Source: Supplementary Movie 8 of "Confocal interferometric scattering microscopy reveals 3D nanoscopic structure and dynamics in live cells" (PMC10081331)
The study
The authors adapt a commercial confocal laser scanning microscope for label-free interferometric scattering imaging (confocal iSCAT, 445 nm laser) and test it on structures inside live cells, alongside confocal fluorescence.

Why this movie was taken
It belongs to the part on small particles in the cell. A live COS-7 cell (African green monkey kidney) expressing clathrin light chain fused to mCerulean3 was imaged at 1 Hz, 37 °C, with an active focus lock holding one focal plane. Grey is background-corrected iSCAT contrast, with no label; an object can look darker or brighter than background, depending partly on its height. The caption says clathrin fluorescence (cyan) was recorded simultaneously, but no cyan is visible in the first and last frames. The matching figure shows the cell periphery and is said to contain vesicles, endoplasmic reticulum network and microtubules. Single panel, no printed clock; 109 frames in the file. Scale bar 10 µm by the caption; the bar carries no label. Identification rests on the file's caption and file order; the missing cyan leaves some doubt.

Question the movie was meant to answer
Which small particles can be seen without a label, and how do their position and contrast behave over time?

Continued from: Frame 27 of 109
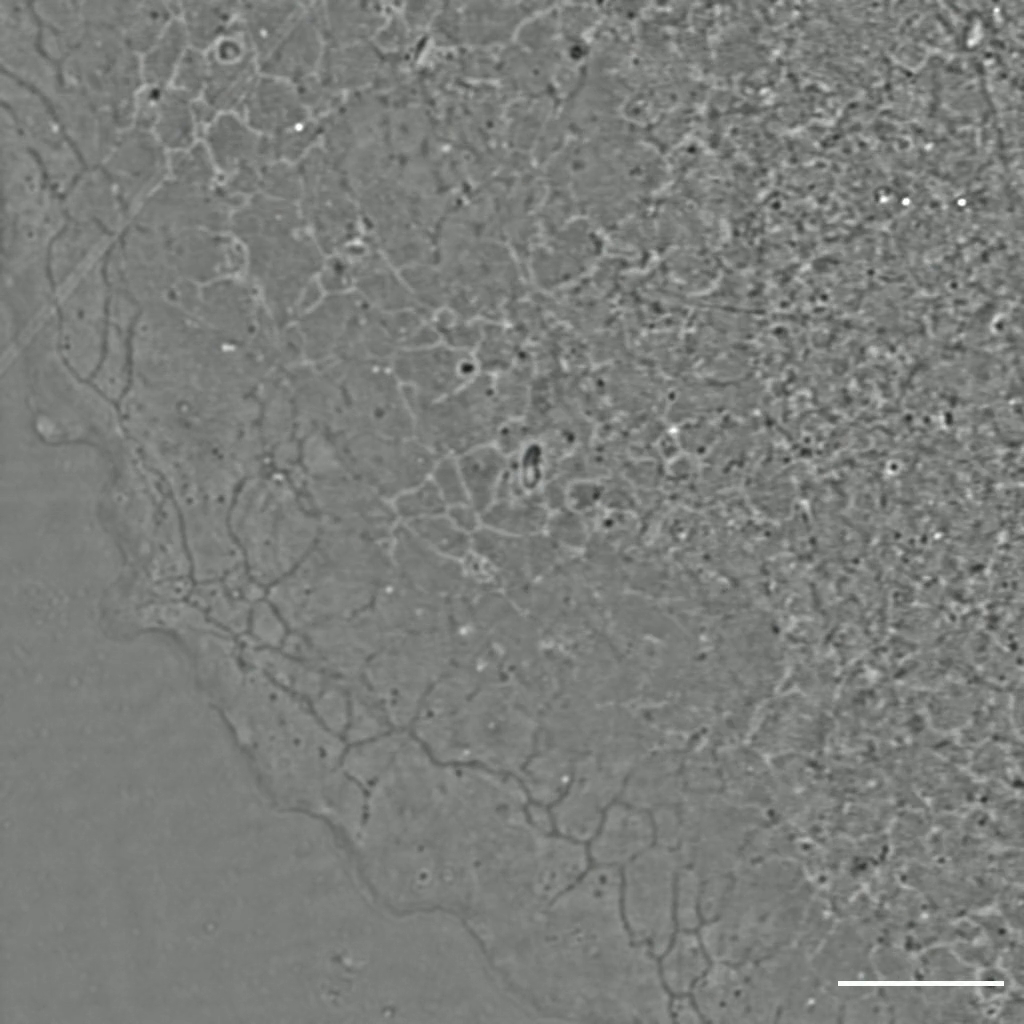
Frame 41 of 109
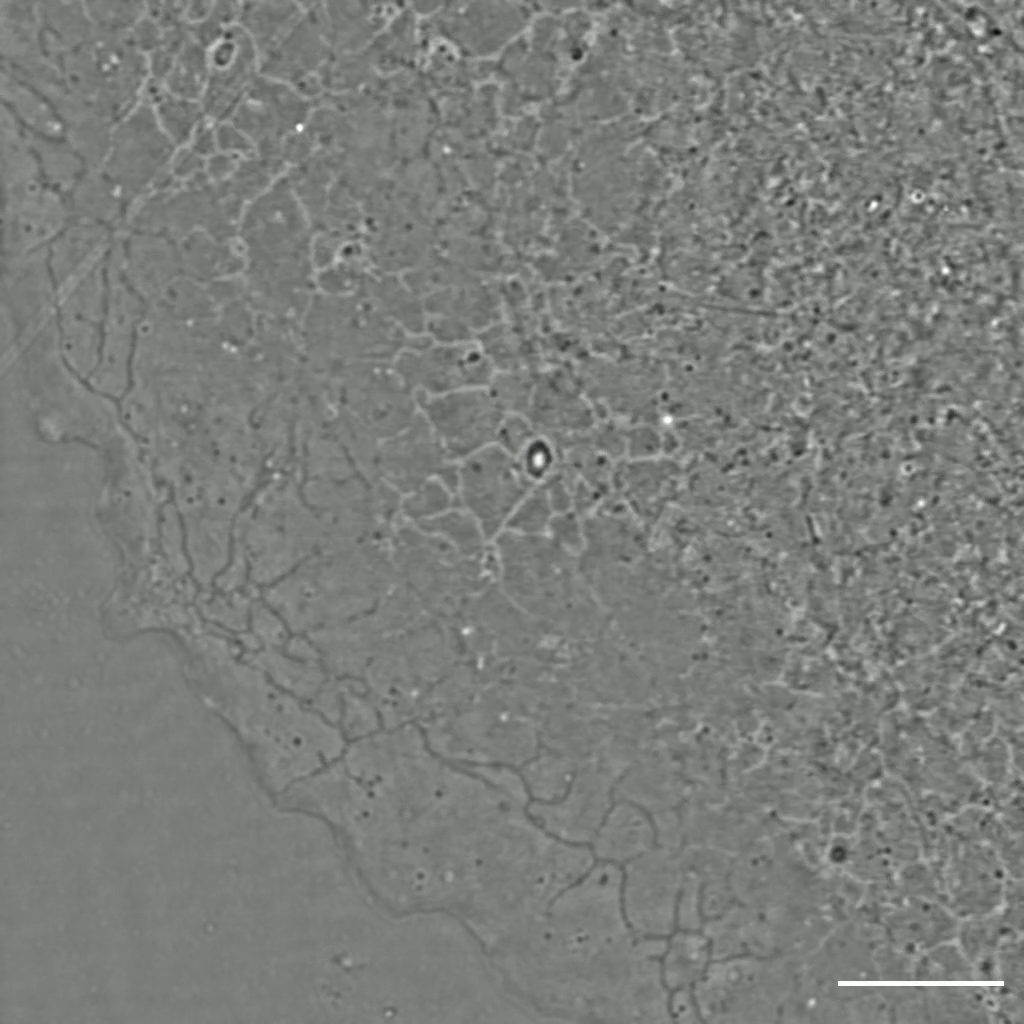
The ER breaks and redraws its polygons from the cell margin to the middle of the network. Near the free edge, several closed loops open into arcs and free-ended branches, while a new tubule runs from a junction to the cell edge. These losses and gains probably reflect retraction, motor-driven extension and sliding junctions, though tubules leaving the focal plane could also seem lost.

The elongated dark body among the central ER polygons becomes a rounder dark ring around a bright core, mainly over the last seven to nine seconds, with little lateral movement. Its gradual change fits a large organelle, perhaps a lysosome or lipid droplet, turning or changing height. A straight ER tubule now reaches it, suggesting contact.

The bright vesicle nearby drifts less than 1 µm, dims and recovers, strengthening the case for confinement. Deeper in, the bright trio has dispersed or changed contrast, and vesicle identities are lost; the straight filament persists, favouring a cytoskeletal bundle or microtubule.

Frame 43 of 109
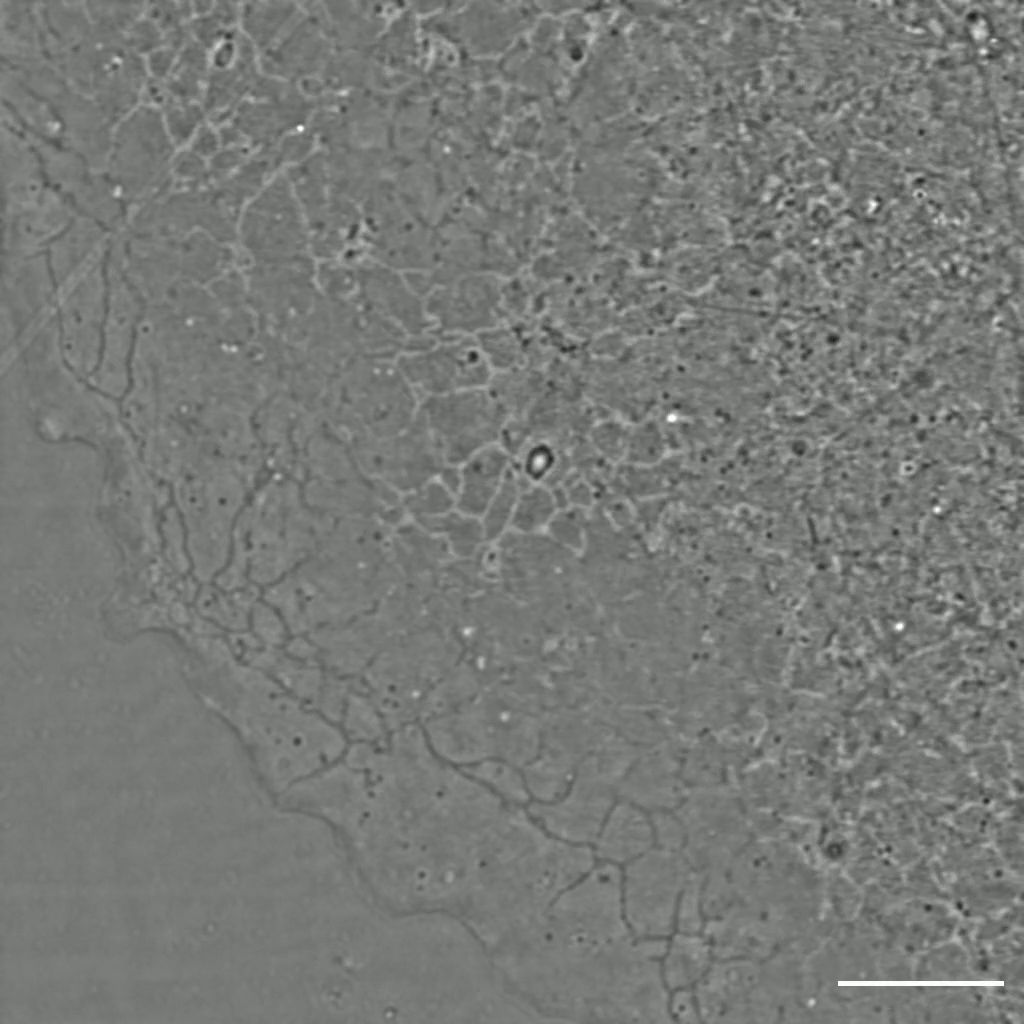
The ER gives up its straight link to the large dark-ringed organelle within a second and reorganises into several smaller, rounded polygons beneath it. The organelle stays put and only its oval outline tilts slightly, so the contact suggested in the last note was brief or merely a tubule passing by, and it did not tow the organelle. Rapid redrawing around a steady body fits tubules sliding along one another and fusing at new junctions, probably with motors pulling. Near the cell margin, an arc of ER gains branches and now looks like a nearly closed polygon, though a tubule tilting into focus would look similar.

The bright vesicle near the network barely moves while the ER loops beside it change, strengthening the case for confinement. Deeper in, one bright particle dims progressively and the ringed vesicle weakens mainly in the last second, while the neighbouring bright particle persists. This again suggests vesicle-specific height changes or turning rather than a focus shift. The straight filament remains.

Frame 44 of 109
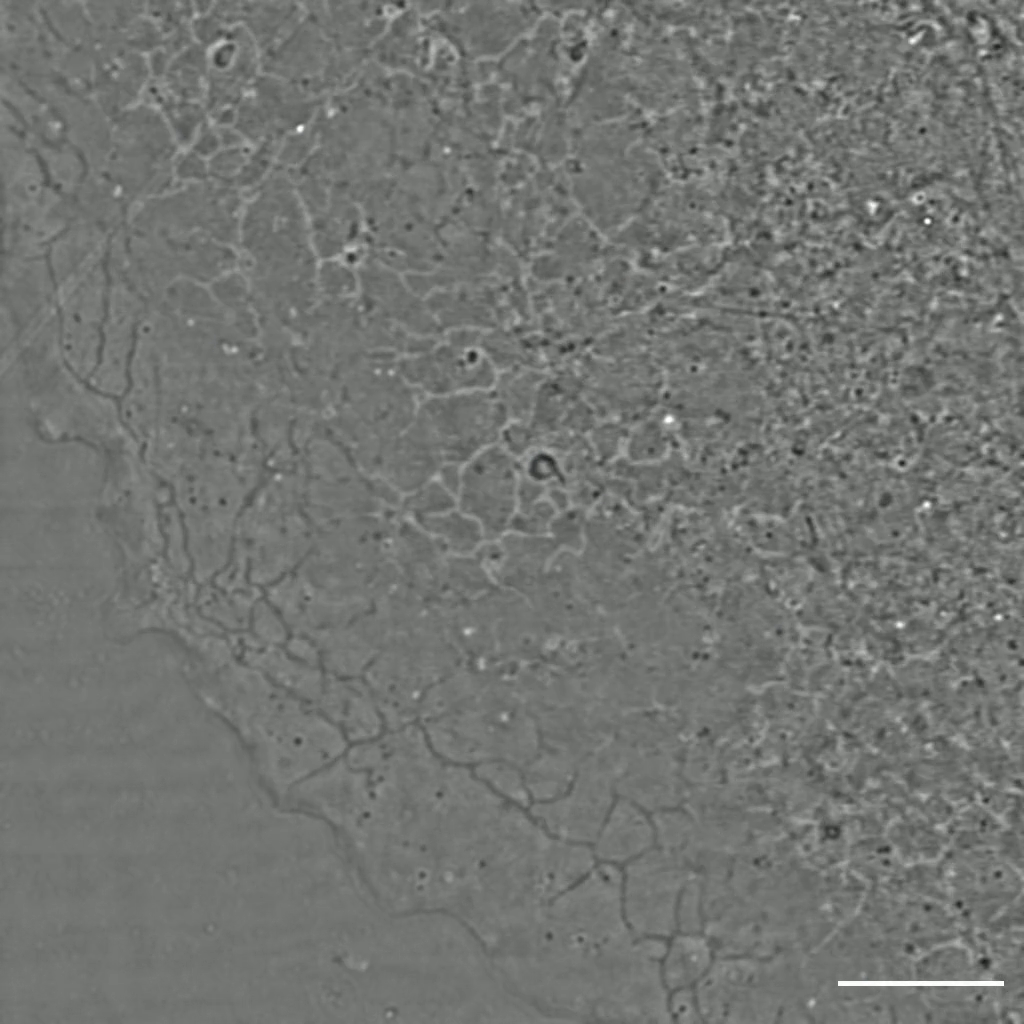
The large dark-ringed organelle in the central ER network turns or changes height within this second: its bright core becomes grey, its outline rounds up, and it shifts about 0.4 µm. A dark stalk about 1 µm long now extends from one side. It could be a membrane tubule drawn from an endosome or lysosome, which in other cells motors can pull out, but an adjoining ER tubule or a separate rod would look the same. A solid lipid droplet is less likely if the stalk belongs to the organelle.

Beneath it, the ER merges several of the small polygons just described into a larger one and shows a thin free-ended branch, so those polygons were short-lived.

In the interior, a compact bright vesicle emerges from a cluster of faint specks beside another ringed vesicle, while the weakening one loses most of its bright ring. The bright vesicle near the network stays put, and the peripheral mesh and its dark particles largely persist, again favouring local motion over a focus shift.

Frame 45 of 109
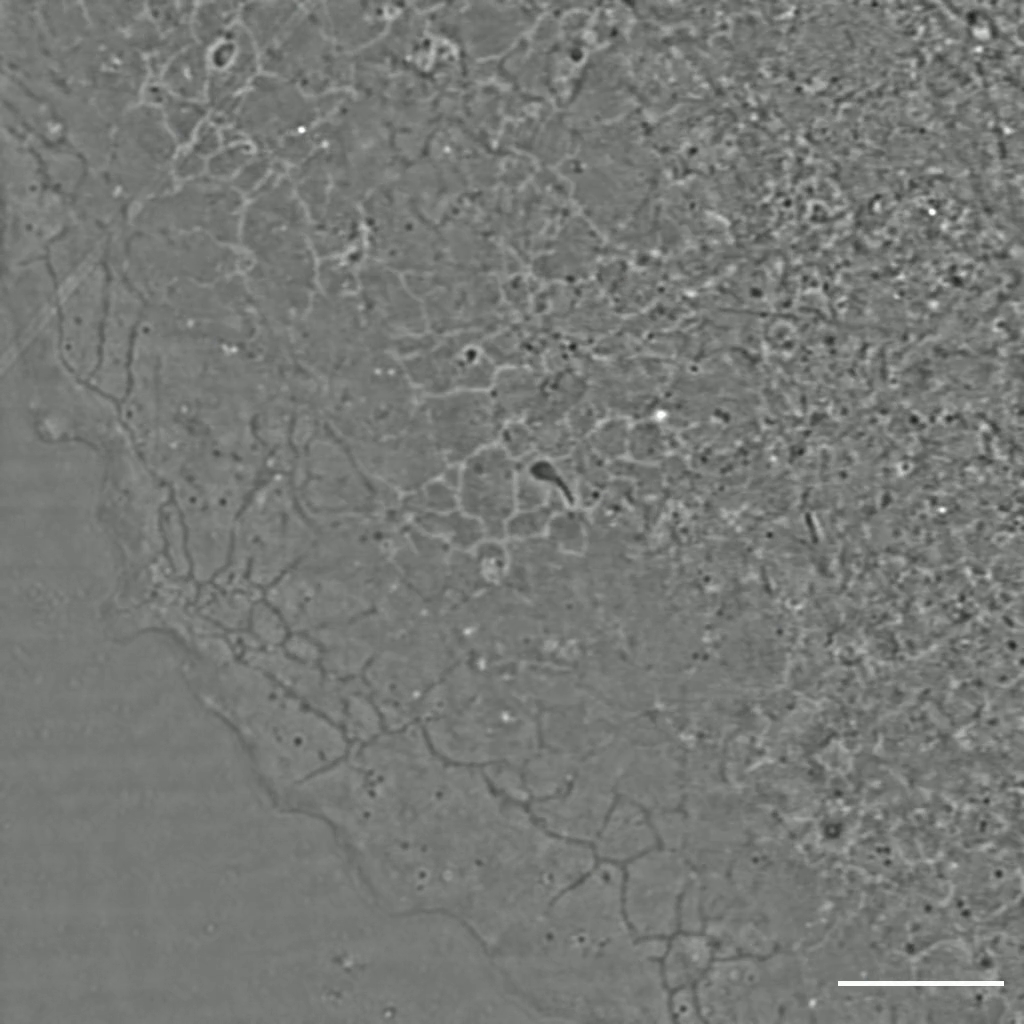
The large dark organelle in the central ER network is now drawn into a tadpole shape: its ring closes into a smaller, solid dark body, and its stalk lengthens from about 1 to nearly 2 µm within a second. Body and tail now look continuous, which favours one organelle over a separate rod lying alongside. Motors may be pulling a tubule from an endosome or lysosome, but a pleomorphic mitochondrion extending, or the organelle tilting flatter into focus, would fit too.

Beneath it, the ER's free-ended branch disappears, and a small ring and a new closed polygon now stand there, as if tubules had retracted and rejoined; tilting could mimic this.

In the interior, one compact bright vesicle becomes a bright crescent edged with dark almost in place, and its ringed neighbour is lost. The vesicle beside them stays bright while moving about 0.6 µm. The straight filament and most of the peripheral mesh persist, so these changes again look local.

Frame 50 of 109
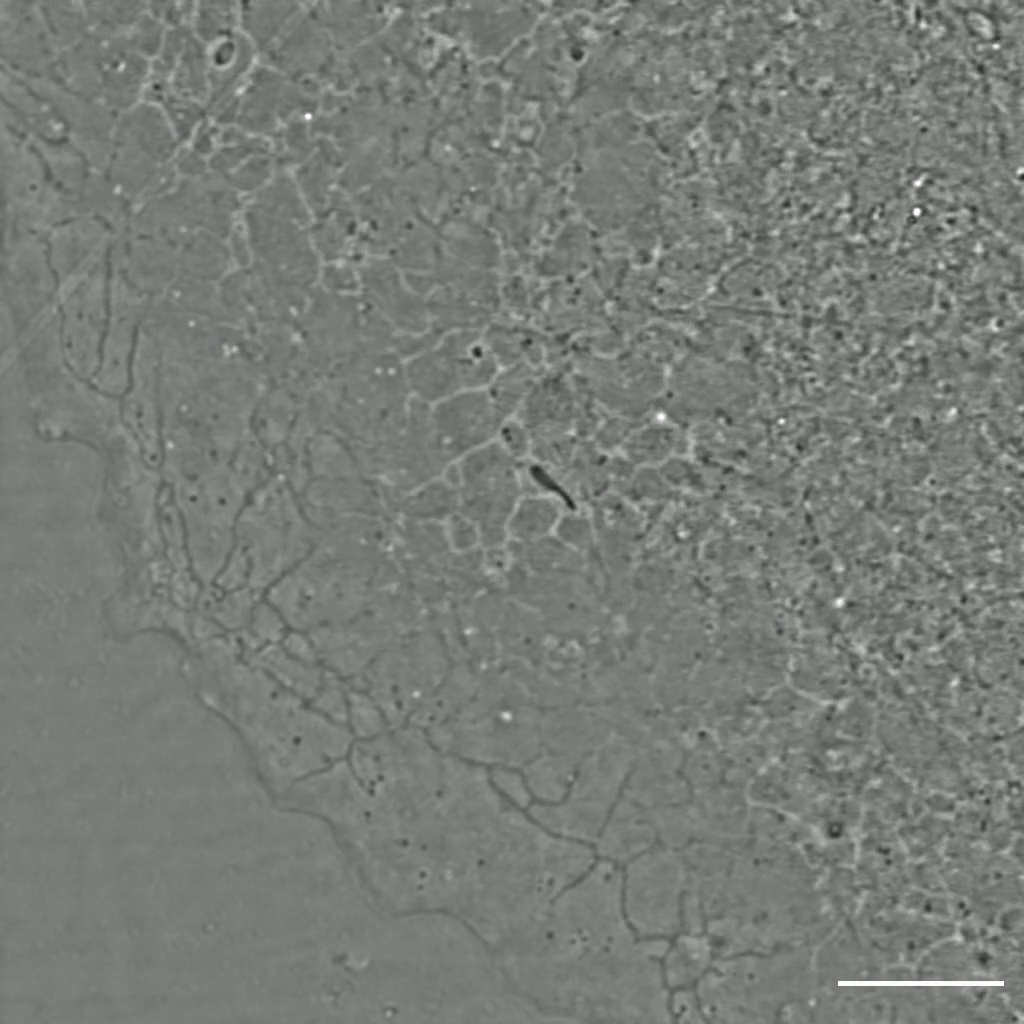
The large dark organelle in the central ER network finishes turning from a tadpole into a slim rod. Its swollen head narrows mostly in the first two seconds while its overall length rises from about 3.1 to 3.5 µm, and the rod then holds its place and shape. Its projected area stays near 1.5–1.6 µm², so the head was drawn into the axis without visible loss of material. In uncoupled cells, mitochondria converting between tubules and rings take up to minutes (PMC5762872), far longer than here, so slow swelling in reverse is unlikely. A curled mitochondrion straightening or a ring turning edge-on would fit better; a tubulated endosome or lysosome remains possible.

The ER around it redraws again, leaving a rounded polygon against the rod. Near the cell margin, an ER polygon opens as its far side fades, leaving a longer straight branch, perhaps by tubule retraction or tilting.

In the interior, neighbouring vesicles alternate between compact bright and dark-centred forms within single seconds, returning to the bright form. That reversibility fits small height changes better than formation or loss of vesicles. The bright vesicle beside the network stays confined.

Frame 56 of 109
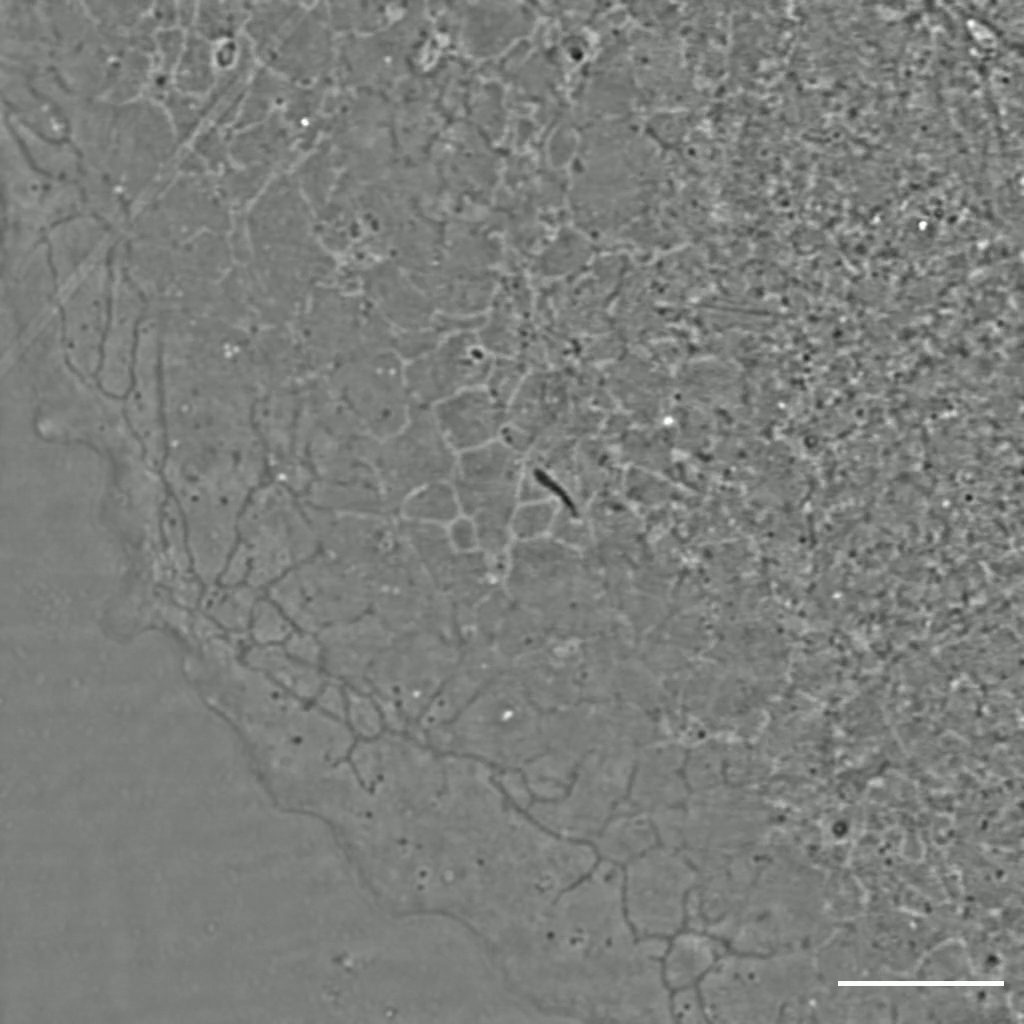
The ER keeps exchanging open branches for closed polygons, while the dark rod it surrounds stays put. The rod keeps a length of about 3.7 µm and a width of about 0.6 µm, so its collapse from the tadpole shape looks finished for now; this fits a straightened mitochondrion, without proving it. Beside it, a long oblique ER tubule gives way to a polygon with a new junction. Near the cell edge, a free-ended branch shortens by about 2 µm, probably by retraction. Farther along the margin, the straight branch noted earlier is replaced by smaller closed compartments, and tubules around a bright node now frame a clear polygon, by fusion or by tilting into focus.

In the interior, a dark vesicle appears within the first second, then holds its place with a paler centre, so it probably arrived or changed height. One bright vesicle dims almost in place after about two seconds, while the bright vesicle beside the network stays within about 0.5 µm. The straight filament now looks double, favouring a bundle or paired filaments, although interference fringes could also double it.

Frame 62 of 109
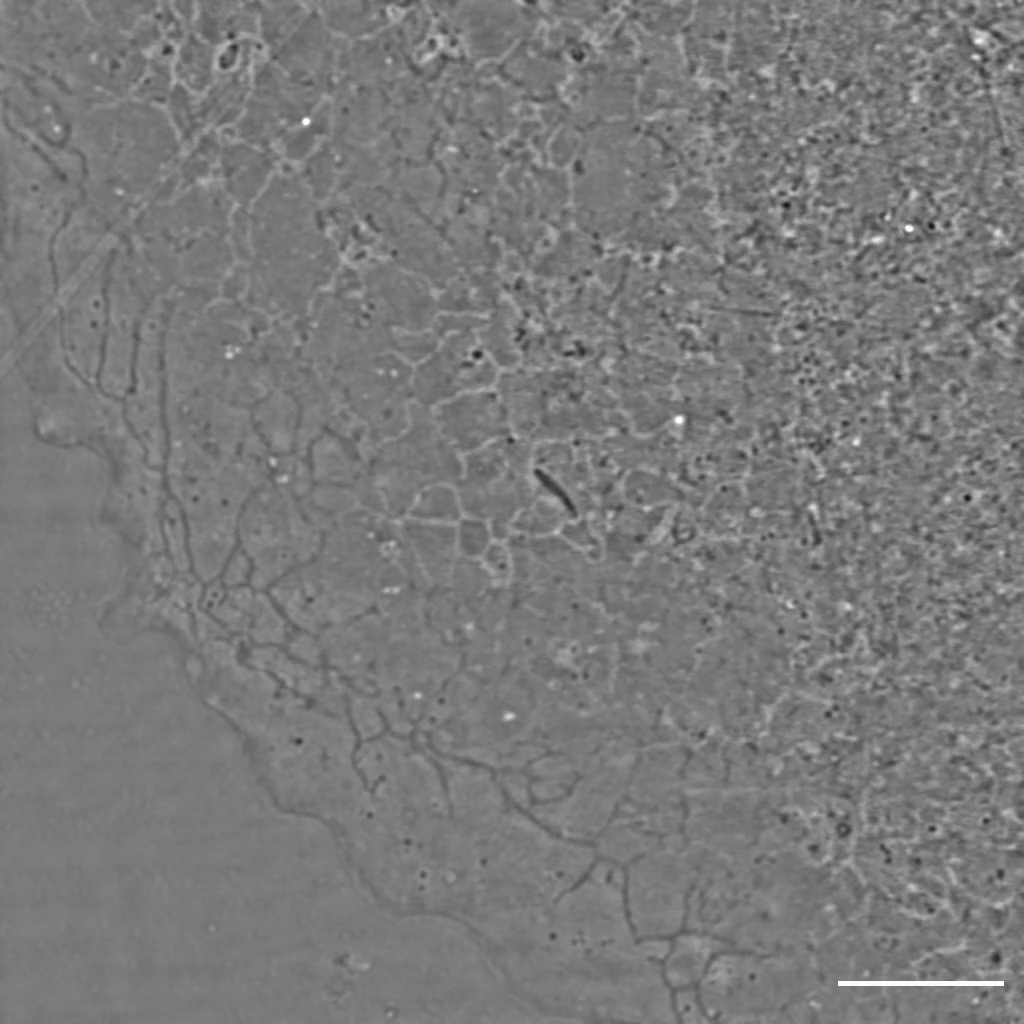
The ER keeps rebuilding around fixed organelles. In the cell margin a tubule branch about 5 µm long now runs outward from the dark network and ends free, while a nearby closed polygon has lost one side. A new loop also stands farther up the margin. Motor-driven extension, retraction and fusion could produce these changes, as could tubules tilting through focus. Beside the central rod, small polygons redraw again, yet the rod holds its place and length, so the neighbouring ER is not visibly towing it.

In the crowded interior, a bright vesicle fades to a small speck for about three seconds, then regains its brightness, ending about 0.9 µm nearer the margin. If it is the same vesicle, a height change plus slow drift explains this. The vesicle beside the network creeps about 0.7 µm and stays bright, so its confinement is loose.

The interior filament soon looks single again after briefly showing several parallel lines, which weakens my argument from its doubling for a bundle and leaves interference fringes or filaments leaving focus as likely causes.

